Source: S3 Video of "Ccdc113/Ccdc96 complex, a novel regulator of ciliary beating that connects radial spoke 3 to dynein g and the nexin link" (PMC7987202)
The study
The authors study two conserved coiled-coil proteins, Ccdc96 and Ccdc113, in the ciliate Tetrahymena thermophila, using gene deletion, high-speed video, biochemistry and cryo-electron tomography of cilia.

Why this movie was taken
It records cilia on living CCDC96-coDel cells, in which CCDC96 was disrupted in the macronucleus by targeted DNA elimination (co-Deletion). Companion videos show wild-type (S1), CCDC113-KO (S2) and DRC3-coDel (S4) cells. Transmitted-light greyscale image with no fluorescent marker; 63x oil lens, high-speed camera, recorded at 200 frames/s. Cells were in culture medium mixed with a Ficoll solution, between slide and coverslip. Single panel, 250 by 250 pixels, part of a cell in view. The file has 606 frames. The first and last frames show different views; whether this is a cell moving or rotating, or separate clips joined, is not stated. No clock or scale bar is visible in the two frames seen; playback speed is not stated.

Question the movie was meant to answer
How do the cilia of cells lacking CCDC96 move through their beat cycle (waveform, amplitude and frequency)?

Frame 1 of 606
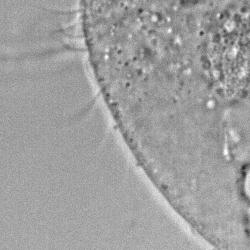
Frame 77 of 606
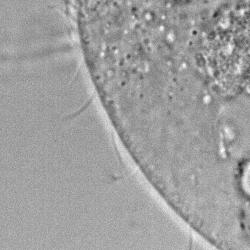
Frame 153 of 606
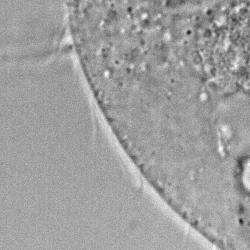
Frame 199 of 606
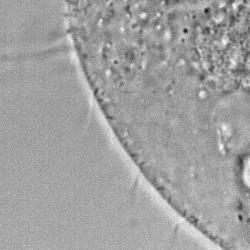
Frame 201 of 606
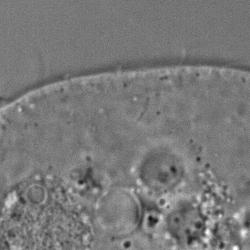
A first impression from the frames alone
Extra time in a slow beat is spent lowered, before recovery starts. Seen: the cilium projects at 1, sweeps down, is still low along the flank at 52 and shows its dark tip only at 70. Later rounds are shorter and alike: extended at 87, 139 and 190, lowered at 104 and 156, tip at 121 and 173. Tip to extended shaft takes about the same time in each round; the lowered part varies most. Inference: the switch from power stroke to recovery may be the variable step without CCDC96, more than dynein sliding speed itself. Known from other work: CCDC96/113 contacts the nexin-dynein regulatory complex, a plausible site for a switching defect.

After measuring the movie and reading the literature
One cilium's long low phase is not general
In a Tetrahymena mutant, one of three fully timed cilia spent the extra time of its slow beat lying low against the cell, while the other two spent it in other parts of the beat, so the movie does not point to one faulty switch.

The decisive controls are missing: wild-type low-phase variance could not be measured because cilia are crowded, there is no rescue movie, and the movies are two-dimensional. What could be tested, generality within the movie, came out against the claim: 1 of 3 fully timed cilia.

A Tetrahymena cilium makes a straight power stroke away from the surface, then returns bent, close to and parallel with the surface. The first reader saw one CCDC96-coDel cilium take a slow beat and proposed that the extra time was spent lowered before recovery began.

I registered all 100 distinct frames of that clip and followed the cilium. The central sighting holds for this cilium. Sweeps take 8, 8 and 6.5 distinct frames; the low stage before the end-on tip appears lasts 24, 10 and 11 (marks set by eye). Splices and repeats do not explain it.

The second half fails. Tip to upright shaft takes 5, 9.5 and 9 frames, shortest in the slow beat. The apparent equality came from stills spaced about 17 file frames apart. In later beats the tip rests at the cell edge before lifting.

The pattern is not general. The neighbour's two beats differ by 9.5 frames, of which 7 are in raising and 2 in the low stage. In the second cell, one cilium's slow beat has a sweep of about 12.5 frames against 7-8, while the remainder stays near 5.4-6.7. Against my reading, a fourth cilium stays low for at least 26 frames until the clip ends, one DRC3-coDel cilium has low stretches of about 12 and 17 frames, and the second cell beats about twice as fast.

The interpretation also probably misplaces the strokes. The paper assigns recovery to movement parallel to the surface, and Fig 3I shows it hugging the cell, with the lifting, still-bending tip at its end. So 'lowered until tip' should include most of recovery. Slow recovery, a true pause and out-of-focus motion cannot be separated here.

The paper already says that CCDC96-coDel waveform and amplitude change between successive beats of one cilium. It plots frequency and amplitude, not phase durations. Related Tetrahymena mutants show pauses, trouble starting the recovery bend, and beat-to-beat inconsistency.

Verdict: a real but single long low stage, best read as the known beat-to-beat irregularity. The cause is untested. The switch hypothesis is not supported, though not excluded for individual cilia.

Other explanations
Rivals 1-4 are not exclusive.
1. Variable switch from power stroke to recovery (the reader's reading), about 15%. For: long low phase in round 1 with an unchanged sweep; the lower cilium stays low after a fast sweep. Against: one complete slow beat; 2 of 3 fully timed cilia disagree; bend initiation is not visible against the bright edge; no wild-type variance.
2. Slow recovery (delayed bend propagation) rather than a pause, about 35% as the account of the upper cilium's round 1. For: the paper describes delayed bend shift; the low shaft changes contrast and shifts during 37-57 before vanishing. Against: its angle is nearly flat at 74-86 degrees over 19-59.
3. Defocus or tilt, contributing about 30%, sole cause about 5%. For: stabilisation shifts span about 7 px vertically and 12 px horizontally; the shaft goes from dark in rounds 1-2 to pale in 3-4. Against: interior contrast steady at 9.1-10.2 (an indirect focus test); the interval between upright positions, which does not need the low stage to be visible, is itself longer in round 1.
4. Coupling to or collision with neighbours: not tested; neighbours in clip 1 have different periods.
5. Still-frame sampling: explains the 'constant' tip-to-extended time (about 95%), not the long low phase.

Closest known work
Nearest: PMC7987202 (opened, passages): same movie and strain; already reports beat-to-beat waveform and amplitude change and a delayed recovery bend in the sister mutant. Left as new: only phase timings of 3 cilia, without a wild-type comparison.
PMC9776847 (opened, passages): Tetrahymena CFAP91-KO; some cilia pause or move slightly back in the power stroke and struggle to initiate a recovery bend; neighbours asynchronous. Also cites pauses at the end of recovery in Chlamydomonas knock-downs. Same kind of defect near RS3; different gene, no variance by phase.
PMC12399478 (opened, passages): RSP3B-KO cilia vary between neighbours and between successive beats of one cilium. Same kind; different gene.
PMC12517402 (opened, passages): wild-type Tetrahymena tip in 3D; slow near-surface recovery, no rest at the reversal; tracheal cilia do rest at the end of the effective stroke; 2D projection often unsatisfactory.
PMC6208767 (opened, passages): FAP43/FAP44/DYH6/DYH7 mutants, incomplete strokes, immotile or rotating cilia; no dwell timing.
PMC6197291 (opened, passages): isolated tracheal cilia; no matching dwell result found.

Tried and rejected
Along-membrane kymographs and spectra gave no clean mutant frequency. Automatic angle peaks jumped between neighbouring cilia and edge residuals, so clip-1 marks were set by eye against the montages. Wild-type low-phase variance was abandoned because cilia are too crowded. A second clip-2 cilium (base 80,78) was plotted but too faint in some beats to score. Times in ms are nominal: clips 2 and 3 recur at about 13-18 distinct frames, faster than the paper's mean for this mutant if all are at 200 frames/s, so clip rates may differ. Splices and duplicate frames do not fall inside clip 1 in a way that could make the effect.

